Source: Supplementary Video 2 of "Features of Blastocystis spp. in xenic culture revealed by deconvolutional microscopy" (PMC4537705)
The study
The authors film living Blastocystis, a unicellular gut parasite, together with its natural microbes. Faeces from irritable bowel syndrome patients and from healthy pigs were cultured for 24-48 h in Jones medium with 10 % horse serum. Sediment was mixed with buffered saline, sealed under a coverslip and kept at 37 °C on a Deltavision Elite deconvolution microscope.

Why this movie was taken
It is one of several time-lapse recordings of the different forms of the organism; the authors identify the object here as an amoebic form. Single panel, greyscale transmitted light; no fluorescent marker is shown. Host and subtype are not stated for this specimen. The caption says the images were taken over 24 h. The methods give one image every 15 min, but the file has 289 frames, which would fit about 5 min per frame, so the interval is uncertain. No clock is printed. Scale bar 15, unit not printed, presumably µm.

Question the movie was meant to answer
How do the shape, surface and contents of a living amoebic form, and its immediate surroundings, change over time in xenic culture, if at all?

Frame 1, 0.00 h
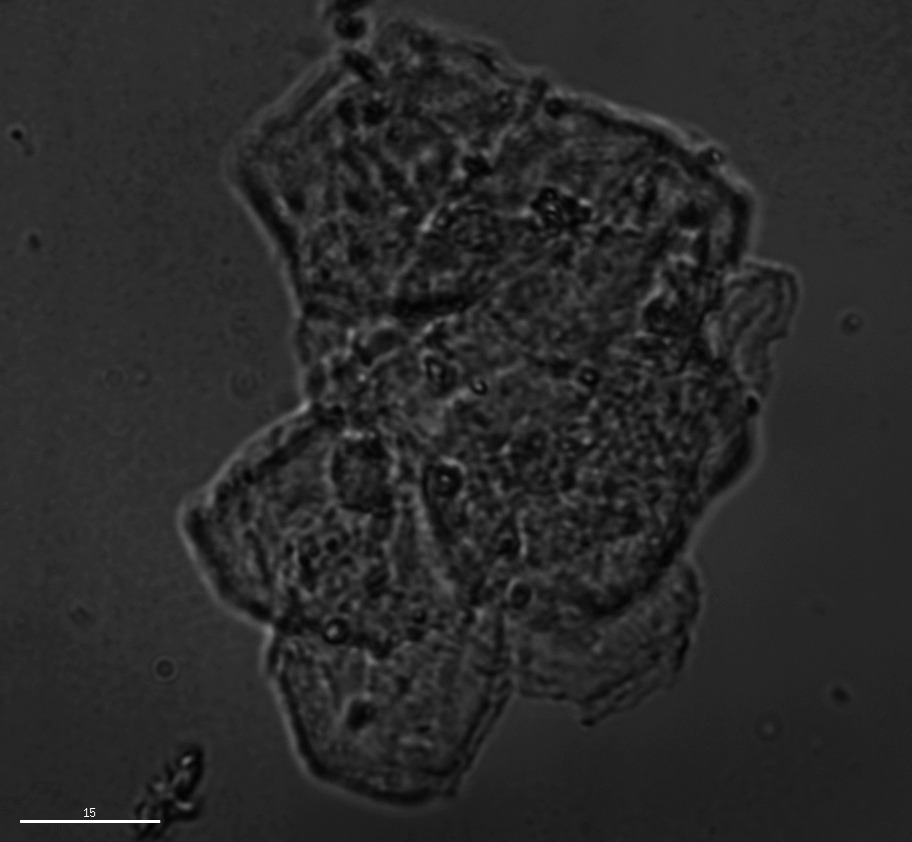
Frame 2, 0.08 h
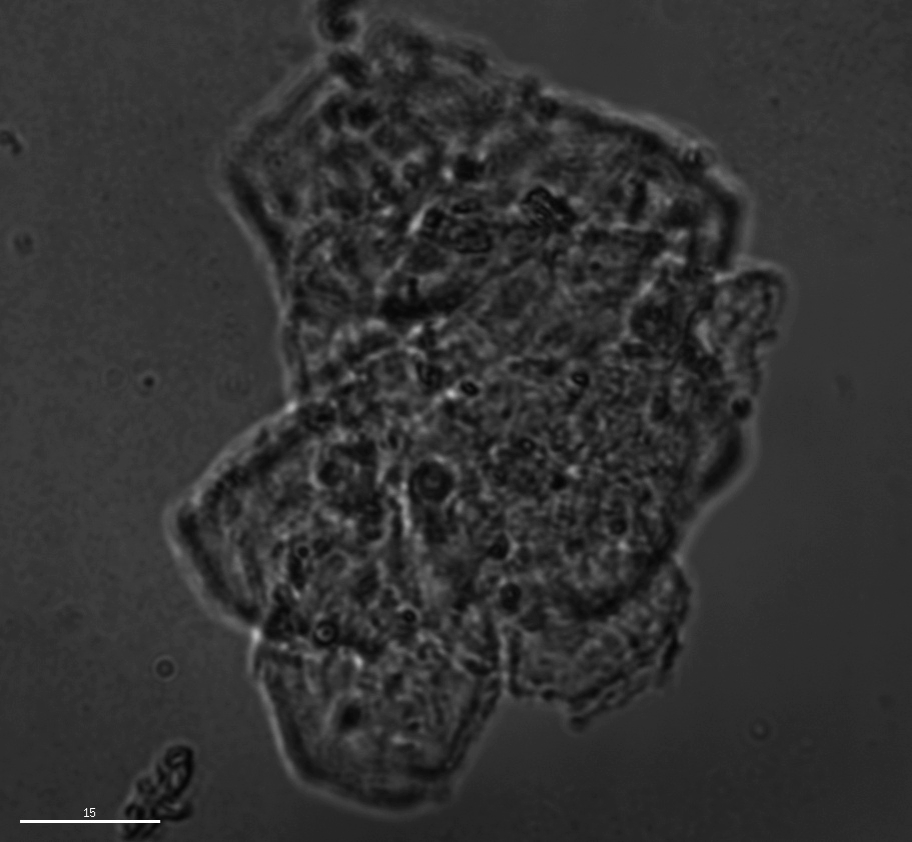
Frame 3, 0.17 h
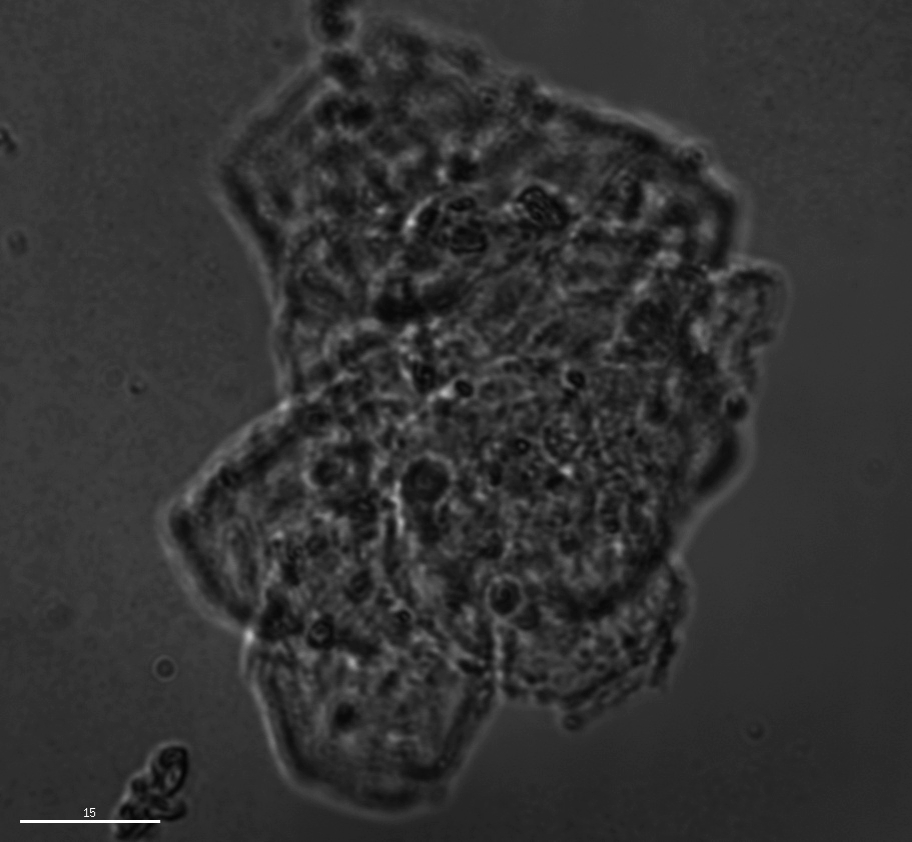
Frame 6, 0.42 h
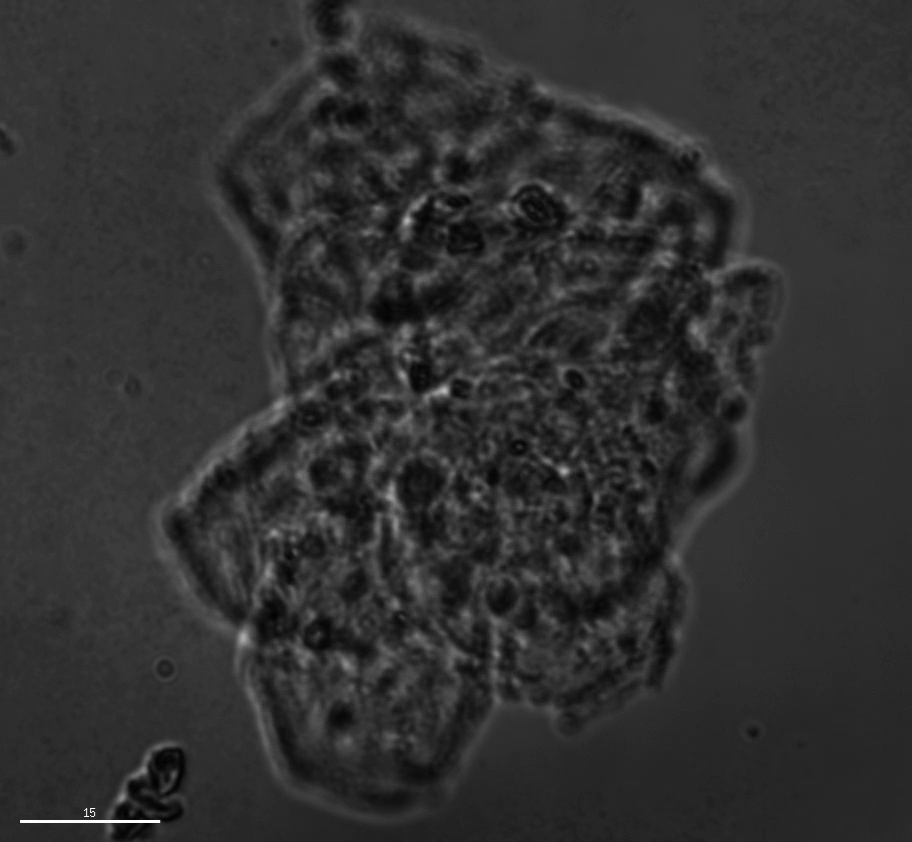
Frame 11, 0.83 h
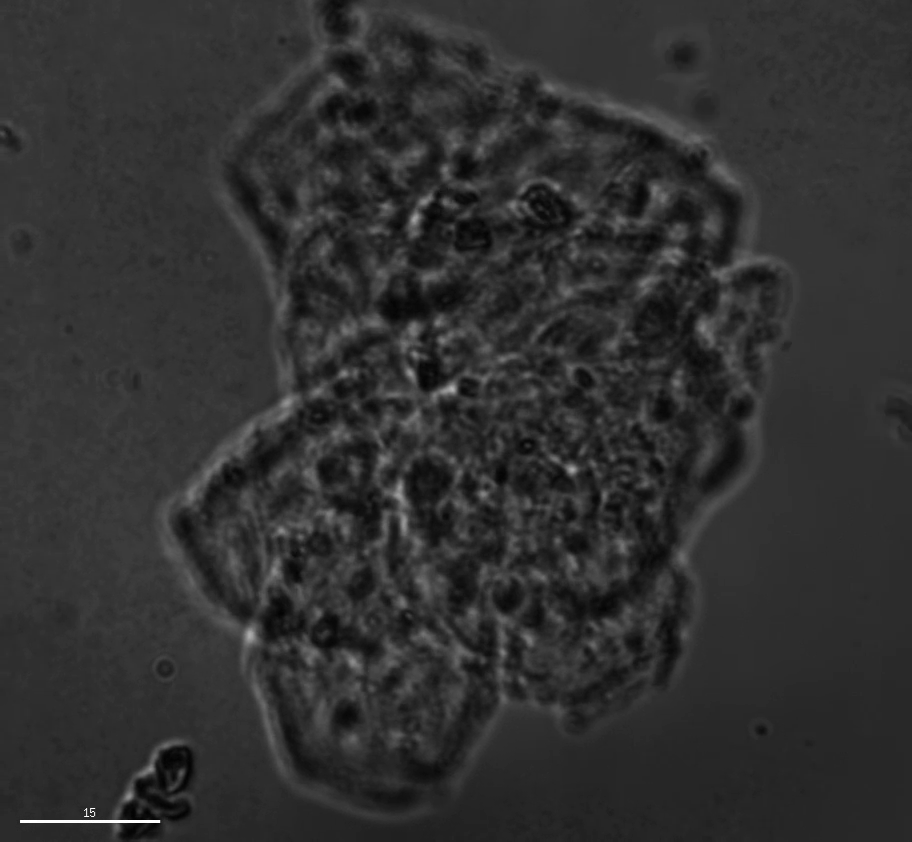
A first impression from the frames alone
The presumed amoebic form looks like several overlapping squamous cells. Seen: flat angular plates with straight free edges and overlap seams, about 65 by 85 µm in total, with no pseudopod, streaming, division or lysis in the whole recording. Established: one culture study cited in the notes gives amoebic forms of 2.9 to 8.0 µm. Inference: shed epithelial squames carrying microbes fit better than one Blastocystis cell. If so, the published label for this specimen, and perhaps the morphology criteria for large amoebic forms in xenic culture, need review. Stillness alone is weak evidence because amoebic forms are not known to move visibly.

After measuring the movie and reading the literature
Filmed "amoebic parasite" looks like shed squamous cells
In one film, the object published as a single amoeba-like Blastocystis parasite looks like several flat, angular, overlapping plates that slowly spread and then lie still, which fits a clump of shed squamous cells better than one parasite, although no identifying stain was done.

What cannot be done comes first: no keratin, DNA or Blastocystis label exists for this object, so its identity is inferred from shape in one movie, n = 1.

Supplementary Video 2 is published as one living amoebic Blastocystis. The body, about 67 by 87 µm, is made of at least four flat plates with straight edges and sharp corners, 23 to 57 µm by hand outline. I tested three seams against random paths inside the body. They stood out in 14 of 21 comparisons: two seams in 11 of 14, the lower-right one in only 3 of 7, and the early frames 21 and 37 in only 1 of 6. The overlap is therefore supported for two seams and visual for the rest. A seam alone does not tell separate cells from a fold. One plate holds a bordered oval that could be a nucleus; the others hold none that is convincing.

The reader's "no change" needs narrowing. Area rises 11%, mostly in the first 11 h of the nominal clock, and local displacement then falls to the pixel limit. The measure recovers an artificial 0.3 µm shift as 0.21-0.28 µm, so the late stillness is real at that scale. Stillness does not prove death. Small bodies at the margin do appear and leave; what they are is untested.

Shed squamous cells carrying microbes fit best, about 80%. Buccal squames give a size match for the largest plate only, about 55 µm. The authors' antibody did not stain amoebic forms and DAPI was not applied to them; they infer different surface antigens. The paper's other living cells are round, and its one ruptured cell leaves a wispy curved membrane. Its amoebic images differ: smooth lobes in Figs. 1 and 10, a creased angular sheet in Fig. 2.

Against this, Blastocystis can reach 185 µm, though described as spherical, and a folded sheet or plant tissue is not excluded. Described amoeboid forms are 2.9-8.0 µm or have pseudopodia and a central body.

The paper reports the enlargement and fissures but not an epithelial identity. Epithelial cells are a listed source of false parasites, as in the Urbanorum case. This is a new case of a familiar error. It matters because a later paper repeats the granule claim. Wider doubt about amoebic forms is not supported by one object.

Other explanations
1. One large Blastocystis amoebic form, as published: about 0.06. For: species size up to 185 µm is reported (PMC6737371); amoeboid forms are said not to move visibly (PMC10732137). Against: those large cells are described as spherical; described amoeboid forms are 2.9-8.0 µm or ovals with pseudopodia and a central body.
2. A single folded sheet, such as a collapsed or ruptured Blastocystis, or several stuck together: about 0.07. For: folds can mimic seams; movie 3 shows a folded sheet. Against: the one rupture shown in the paper (Fig. 4) leaves a thin wispy curved membrane, not angular layered plates; n = 1.
3. Plant or food tissue: about 0.06. For: common in stool. Against: no thick wall seen and soft spreading; not tested.
4. Focus illusion: about 0.01 for the whole pattern. For: the seams score poorly at frames 21 and 37. Against: from frame 65 to 289, 13 of 15 seam scores pass, and the free plate edges are visible throughout.

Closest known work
Nearest: PMC12051917 (passages opened): the "Urbanorum" case, a supposed stool parasite re-examined and doubted; it lists epithelial cells among objects mistaken for parasites. Same kind of error, different object. Left as new: the re-reading of this one published Blastocystis specimen.
PMC4537705 (opened): source; same object, opposite identity.
PMC4664278 (passages opened): amoeboid forms rare and mostly non-viable; repeats the source's granule claim, noting no follow-up; does not propose epithelial cells in the passages read.
PMC3853151 (passages): amoebic forms 2.9-8.0 µm. PMC10732137 (passages): amoeboid form with pseudopodia and central body. PMC6737371 (passages): sizes 5-185 µm. PMC3001196 (passages): buccal cell sizes.

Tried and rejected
Size as proof: rejected, Blastocystis up to 185 µm reported. Complete stillness: rejected, 11% area gain and early spreading. Plates sliding as separate rigid units: not shown; most strain is uniform. A nucleus per plate: only 1 convincing. Seams at all frames: not supported, 14 of 21, weak early and for the lower-right flap. Movie 4 as a quantitative movement control: failed twice; replaced by the synthetic control, which worked, with the lobes in movie 4 growing by eye. Searches found no earlier correction; they cover only openly licensed titles and abstracts.

